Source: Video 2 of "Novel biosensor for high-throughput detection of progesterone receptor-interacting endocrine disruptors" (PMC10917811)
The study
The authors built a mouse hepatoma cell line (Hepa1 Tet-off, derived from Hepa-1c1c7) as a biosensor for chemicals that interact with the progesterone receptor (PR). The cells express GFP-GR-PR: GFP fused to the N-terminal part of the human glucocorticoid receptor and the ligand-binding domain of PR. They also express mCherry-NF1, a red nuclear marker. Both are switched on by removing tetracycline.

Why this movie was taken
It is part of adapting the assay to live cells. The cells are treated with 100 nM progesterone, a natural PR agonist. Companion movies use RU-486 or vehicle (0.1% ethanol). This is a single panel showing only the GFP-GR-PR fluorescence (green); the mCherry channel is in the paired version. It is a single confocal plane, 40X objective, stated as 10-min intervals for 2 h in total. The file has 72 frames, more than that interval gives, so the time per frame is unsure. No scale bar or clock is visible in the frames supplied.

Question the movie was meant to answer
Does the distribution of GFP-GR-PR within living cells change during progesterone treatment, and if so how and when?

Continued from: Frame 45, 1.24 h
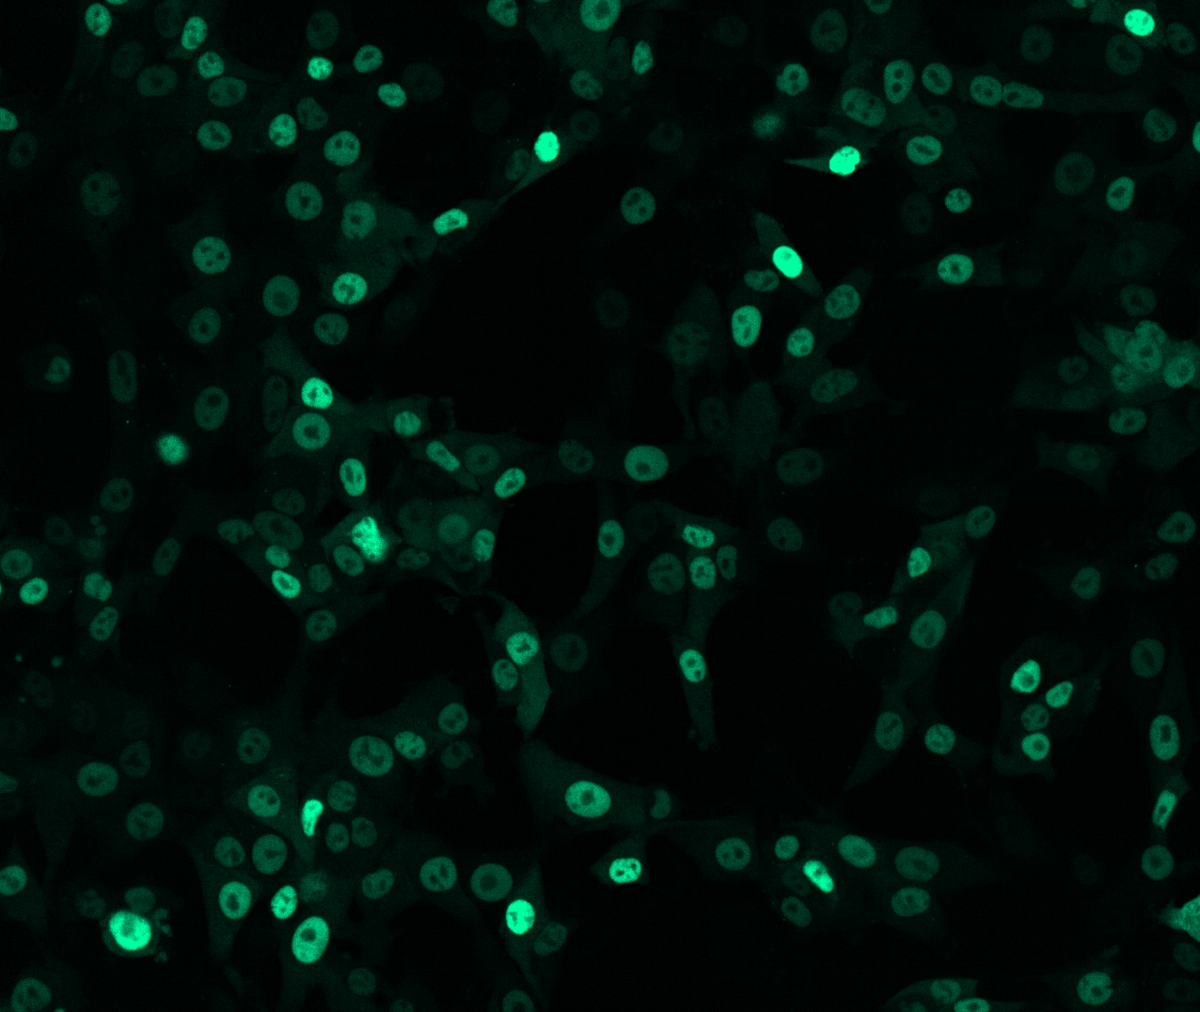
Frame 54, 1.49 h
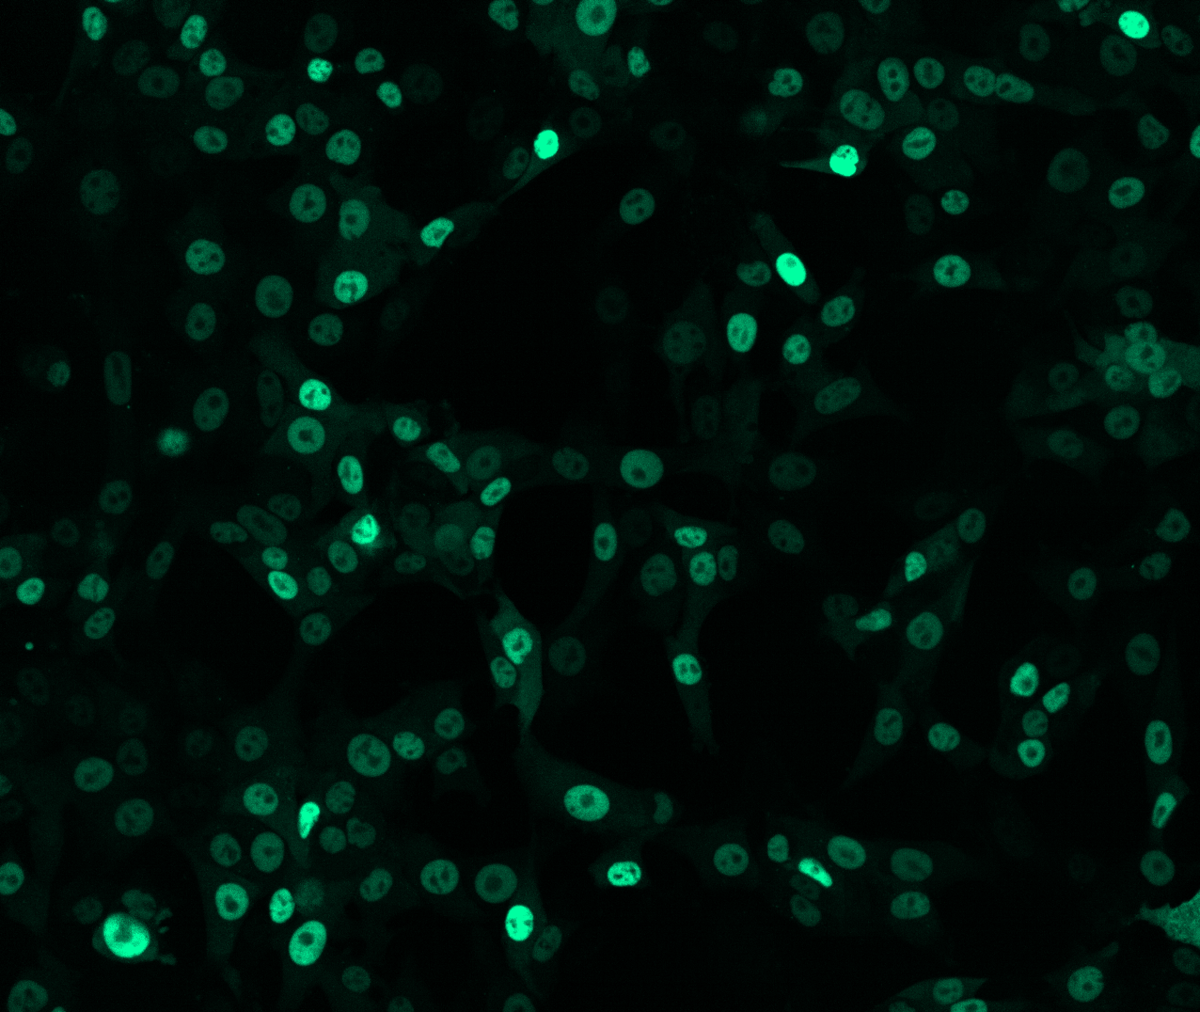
GFP-GR-PR is now mostly nuclear, with only slow net redistribution left. Cytoplasm stays dim and nuclei stay bright with dark probable nucleoli in strong and weak expressers alike, yet the shift has not stopped: across the interval typical nuclei gain about 5% and cytoplasm loses about 7%, and the ratio rises in over nine cells in ten. Nothing suggests a return to the cytoplasm. That is expected if progesterone persists and, as for GR, export takes hours (PMC3146484).

The right-edge cluster shows that late import is real. Its large nucleus keeps brightening while its nuclear-marker signal hardly changes, so a focus shift cannot account for it. A brief focus change does explain another event. In the crowded group left of the central gap, the blurred bright body overlapping the compact nucleus drops out of view, in both GFP and the nuclear marker, leaving the nucleus clean.

The granular cell right of centre gradually thins, perhaps by spreading, and still shows no clear nucleus. The blebbing cell keeps an intact-looking nucleus with a dark probable nucleolus, which argues against its dying.

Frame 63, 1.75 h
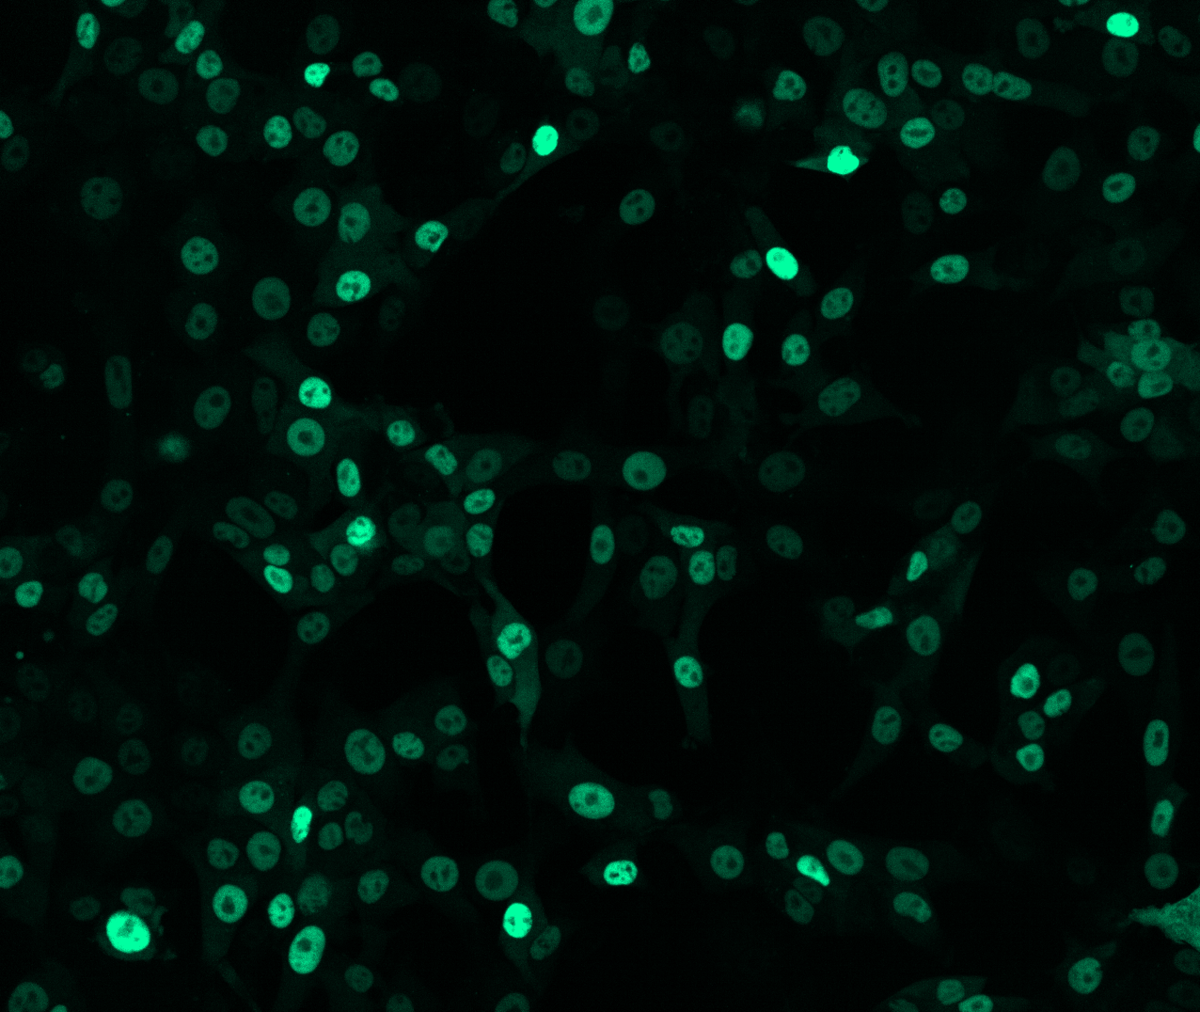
GFP-GR-PR holds a mostly nuclear distribution that is still creeping upward: no wave of import or export crosses this interval, and strong and weak expressers keep bright nuclei, dark probable nucleoli and dim cytoplasm, but the typical nucleus-to-cytoplasm ratio rises about a further 10%. Progesterone-bound receptor probably continues to enter from a small remaining pool faster than it leaves. The outcome is not all-or-none, since the bright elongated cell beside the central gap and the right-edge cluster keep visible cytoplasmic receptor even as their nuclei brighten. Incomplete ligand occupancy, chaperone rebinding or ongoing synthesis could each maintain that pool.

In the crowded group left of the central gap, the blurred body beside the compact nucleus reappears briefly and fades again, in both GFP and the nuclear marker, which marks it as an overlapping cell moving through focus rather than late import. The granular cell right of centre has faded further without revealing a nucleus. The blebbing cell's nucleus is very bright but still shows a dark nucleolar gap, so there is no sign of nuclear collapse. Neighbouring cells shift slightly but stay spread, so sustained nuclear receptor causes no obvious general damage here.

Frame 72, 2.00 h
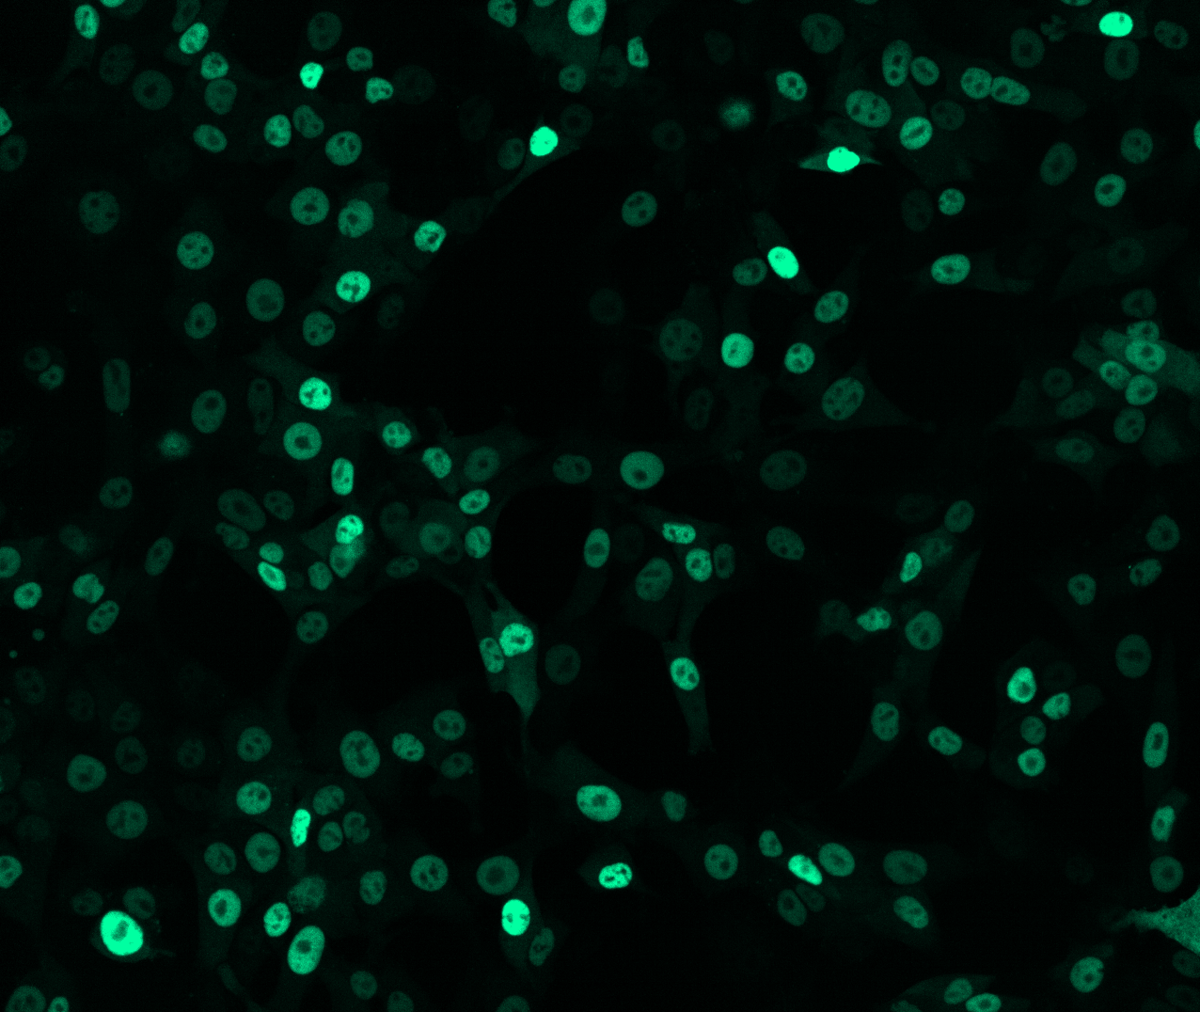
GFP-GR-PR ends the movie in a sustained, mostly nuclear distribution. Nuclei stay bright, the probable nucleoli stay dark and cytoplasm stays dim, with no return of receptor to the cytoplasm. The ratio still edges up by about 5% across the interval, so the population is close to a plateau but not flat. Over the whole movie, receptor redistributed after a short lag, through a crossover in which most nuclei overtook their cytoplasm, and then a long, slowing approach: the median nucleus-to-cytoplasm ratio went from about 0.5 to about 5. With vehicle alone it stays near 0.5, so the shift depends on progesterone. The order is sound, but the times remain uncertain.

The cells remain mobile and spread. In the crowded group left of the central gap, the compact nucleus shifts relative to a dimmer neighbouring nucleus, and the blurred overlapping body now lies faintly between them. The bright elongated cell beside the central gap keeps a residual cytoplasmic pool, while the dimmer cell pressed against it has almost none. The blebbing cell now has a smoother outline and still has a dark probable nucleolus, which argues against progressive nuclear collapse, though its fate remains unsettled.

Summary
GFP-GR-PR reports steroid binding by changing compartment. From work on related receptors, chaperones probably hold the hormone-free receptor in the cytoplasm, and hormone binding shifts the import-export balance towards the nucleus. At 0.00 h the cytoplasm held most of the GFP and nuclei were about half as bright; this persisted at 0.06 h. By 0.23 h about a third of nuclei exceeded the cytoplasm, and by 0.48 h about four in five did. Nuclear gain and cytoplasmic loss continued through 0.73 and 0.99 h, by when nearly all cells had crossed over. From about 1.49 to 2.00 h the nucleus-to-cytoplasm ratio only crept upward, from about 4.3 to 5.1, with no return to the cytoplasm. The opposite changes in the two compartments indicate relocation of existing receptor more than new synthesis. GR export takes hours (PMC11661806), so the slowing probably reflects a nearly emptied cytoplasmic pool more than balanced traffic. Chaperone release, pore transport and chromatin binding were not visible. Times assume 2 h in total; 10-min frames would stretch 72 frames to about 12 h.

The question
Yes: GFP-GR-PR moves from a mainly cytoplasmic to a mainly nuclear distribution in living cells. The 0.00 and 0.99 h frames show the change most plainly, 0.23 h catches the uneven crossover, and 1.49 and 2.00 h show that it is sustained. The companion movies link it to the ligand: with vehicle the ratio stays near 0.5 throughout, and with RU-486 it climbs slowly to only about 1.2. The movie answers when only partly: the order of lag, crossover and slowing accumulation is sound, but the frame interval and moment of hormone addition are uncertain. If the movie spans 2 h, half of the change in nuclear share was complete by about 25 min.

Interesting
First, neighbouring cells cross over at different times (0.23 h), yet nearly all measurable cells become nuclear later. Chaperone release, import capacity or local hormone access may vary. I am confident of the asynchrony, not its cause; bright expressers tend to cross slightly sooner. Tracking ratios across progesterone doses and after washout and re-exposure would show whether lag is a stable cell property.

Second, the bright elongated cell beside the central gap and the right-edge cluster keep cytoplasmic receptor at 2.00 h, while the dimmer cell pressed against the elongated one has almost emptied. This could reflect partial occupancy, a large receptor load, continued export or synthesis, or cell overlap. The pool is clear, its origin uncertain. Z-stacks, higher doses, cycloheximide and photobleaching of one compartment could separate these.

Third, dark gaps, probably nucleoli, persist as nuclei fill. Receptor may lack binding sites there or be kept out of dense nucleoli; exclusion is very likely, the mechanism a guess. A nucleolar marker, a GFP-only control and a DNA-binding mutant would test this. One cell broke the pattern: from about 0.4 h it rounded up and blebbed, then lost most of its nuclear GFP without dividing, and was probably dying.

